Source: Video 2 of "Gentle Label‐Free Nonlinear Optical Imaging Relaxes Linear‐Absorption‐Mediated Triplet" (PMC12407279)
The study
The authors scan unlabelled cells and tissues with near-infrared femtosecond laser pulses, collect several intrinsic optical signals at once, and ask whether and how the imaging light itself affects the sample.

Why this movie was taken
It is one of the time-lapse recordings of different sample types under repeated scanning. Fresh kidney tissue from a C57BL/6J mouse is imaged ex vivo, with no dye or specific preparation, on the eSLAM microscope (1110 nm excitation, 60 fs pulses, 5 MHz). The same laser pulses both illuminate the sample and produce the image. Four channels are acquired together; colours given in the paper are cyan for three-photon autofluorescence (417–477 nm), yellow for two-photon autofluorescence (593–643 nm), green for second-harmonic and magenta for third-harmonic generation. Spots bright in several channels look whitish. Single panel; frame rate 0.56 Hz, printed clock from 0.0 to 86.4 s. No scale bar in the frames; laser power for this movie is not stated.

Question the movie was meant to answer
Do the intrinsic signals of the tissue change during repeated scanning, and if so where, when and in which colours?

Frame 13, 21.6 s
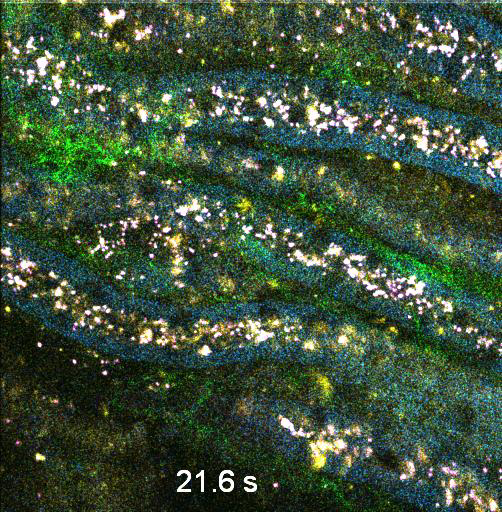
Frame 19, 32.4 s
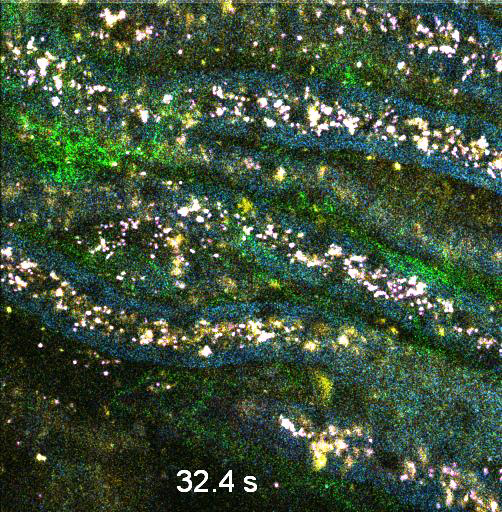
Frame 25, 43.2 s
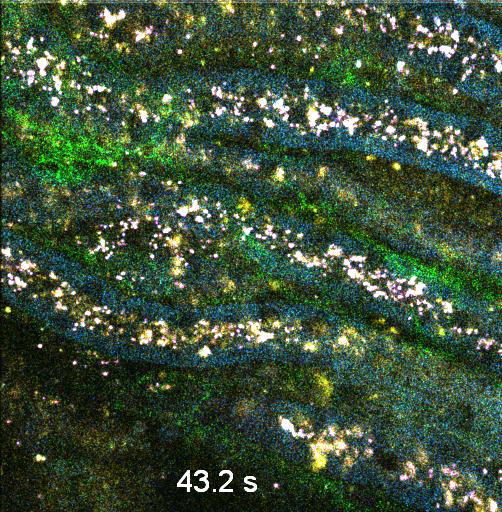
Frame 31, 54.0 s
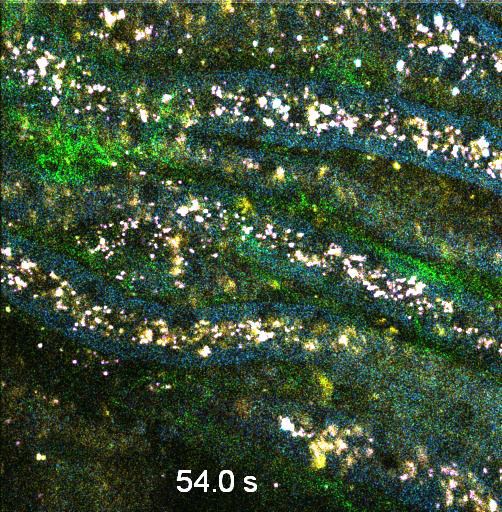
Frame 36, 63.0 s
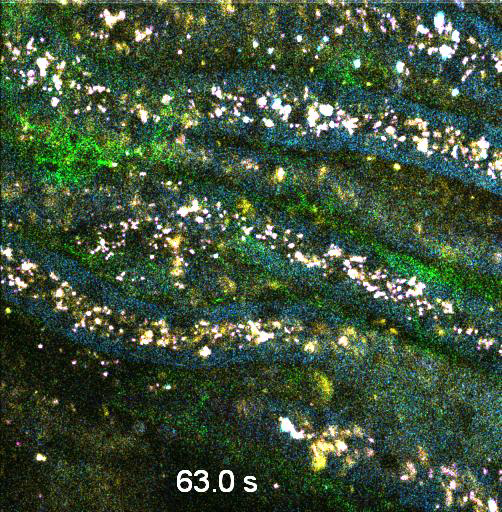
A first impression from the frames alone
Delayed, punctate, persistent gain of autofluorescence at selected granules, three-photon signal before two-photon. Seen: one small body gains three-photon autofluorescence from about 16-22 s, turns white and saturates by about 30 s. Others start from about 36 s, and the response is multifocal by 54 s. Positions hold and most gains persist, while diffuse tubule signal falls. Inference: each granule accumulates light-driven products until emission rises steeply, so the imaging light itself makes new fluorophores. The short-wavelength-first order suggests product chemistry that broadens with time, not a metabolic NAD(P)H rise, which should brighten diffuse mitochondria-rich cytoplasm.

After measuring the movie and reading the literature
Imaging laser makes scattered kidney granules light up
During 86 seconds of repeated laser scanning, about 37 tiny bodies in one piece of fresh mouse kidney brighten after a delay and mostly stay bright while the surrounding tissue dims, which is the light-damage glow the authors themselves report from this movie.

What cannot be tested comes first. The movie has no unscanned field, dark interval, power series or fixed tissue, so it cannot itself show that light dose, rather than clock time, causes the change. Every statement on cause is borrowed from the source paper or inferred.

What is seen is clear. In one field of fresh kidney, about 37 small bodies brighten after a delay, and 35 of 37 keep most of the gain. The first is a quarter of the way up at about 20 s; the others reach that point between about 31 and 76 s. Gains outnumber losses 34 to 0 at a firm threshold but only 47 to 24 at the loosest one. Diffuse tissue and 434 non-responding granules dim, which speaks against a gain change or a metabolic rise.

Few granules respond: 28 of 603 candidates, 21 of them among the 235 brightest. Brightness favours response, yet most bright granules stay quiet, and among responders the brighter ones start later. Simple 'more absorber, earlier damage' is therefore not supported.

The colour claim must be narrowed. Blue leads red in 20 of 37 bodies, ties in 13 and trails in 4, by a median of one frame in a movie that behaves like a three-frame running average. When bodies must brighten in all three channels the median lead is zero (12/12/4, p=0.09). The two clear hamster spots tie. Chicken and rat patches mostly show blue first (17 of 21; 8 of 9), but many belong to diffuse areas. The source already plots faster three-photon than two-photon growth in chicken, which needs no changing chemistry.

The best explanation is the authors' own: heterogeneous white hyper-fluorescence, a photodamage glow. Figure 2b shows this very field with an arrowhead, and Table S5 lists delayed, nonlinear, spreading spots. The image of Fig. S7c, which plots a kidney spot over time, could not be opened; only its legend was read. Galli and colleagues, the nearest independent paper opened, described similar growing spots in 2014, including work on mouse kidney sections.

Left over are a weak colour order, three blue discs of about 7 um that may be nuclei or red cells, and an upper-right bias in responders (19 of 28 against 7.8 expected) that uneven illumination may explain. The mechanism, the product and the granules' identity are untested. The finding is real, but it is the effect the movie was published to show.

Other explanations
1. Metabolic NAD(P)H rise: about 2%. Against: diffuse blue signal falls.
2. Focus drift or motion as main cause: about 4%. For: 24 losses at the lowest threshold and edge pairs in the difference map. Against: drift below 1 px; 34 gains to 0 losses at 60 levels.
3. Bubble or other interface after local heating: about 10% as contributor to the largest late blobs. For: saturated area expands; cavitation occurs in chicken muscle in the source. Against: gradual rise in all colours, no dark voids seen.
4. Colour order from display: clipping, magenta THG already in R, selection on G and B, 3-frame smoothing. About 60%. For: the lag loses significance when all channels are required. Against: one chicken body shows B 147 s, G 157 s, R 175 s, and the lag survives at half-rise in unsaturated bodies.
5. Different detection of one fixed product in the two channels: about 30% for the order. For: the source plots 3PAF growing faster than 2PAF in chicken under unchirped pulses and treats it as detection of order 3 against 2 (Fig. 3a; Methods).

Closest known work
PMC12407279 (source, opened): same movie, same phenomenon, same phototoxic reading. Left as new: only counts, and a weak colour order.
PMC4208781 (Galli 2014, opened at selected passages): nearest independent paper. Repeated multiphoton scanning gives fluorescent spots that grow in number and size after many scans, depending on total dose, in several tissues including mouse kidney cryosections; nuclei do not brighten. Differs: 781 nm ps pulses, no three-photon channel.
PMC10939229 (compact SLAM, opened at selected passages): related instrument, mouse kidney, photodamage monitoring; no granule time course in the passages read.
PMC4128758 (Drosophila, 1.0-1.2 um): search abstract only, not opened.

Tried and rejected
- Spread from the first body: rho=0.32, p=0.054; pairwise onset difference against distance rho=-0.04, p=0.27. No wave shown.
- Nearest-neighbour clustering was inflated by double-counted peaks (46 'responders'); with 28 unique, brightness-matched ones it vanishes (p=0.61).
- Regional bias remains: 19 of 28 in the upper right, 7.8 expected, maximum 16 in 2,000 draws. The right is also brighter in the red-cell movie and carries the rat change, so uneven illumination or focus is likely; untested for this field.
- Absolute-threshold colour order (3.6-7.2 s) rejected: biased by smaller R gain.
- One 'body' at y474 x188 was a clock digit and was excluded.
- My earlier statement '35 gains, 0 losses' held only at threshold 60; the full series is now given (after a wider text mask, 34/0).
- Chicken and rat colour counts were selected on G and B and include diffuse patches, so they are weak support.

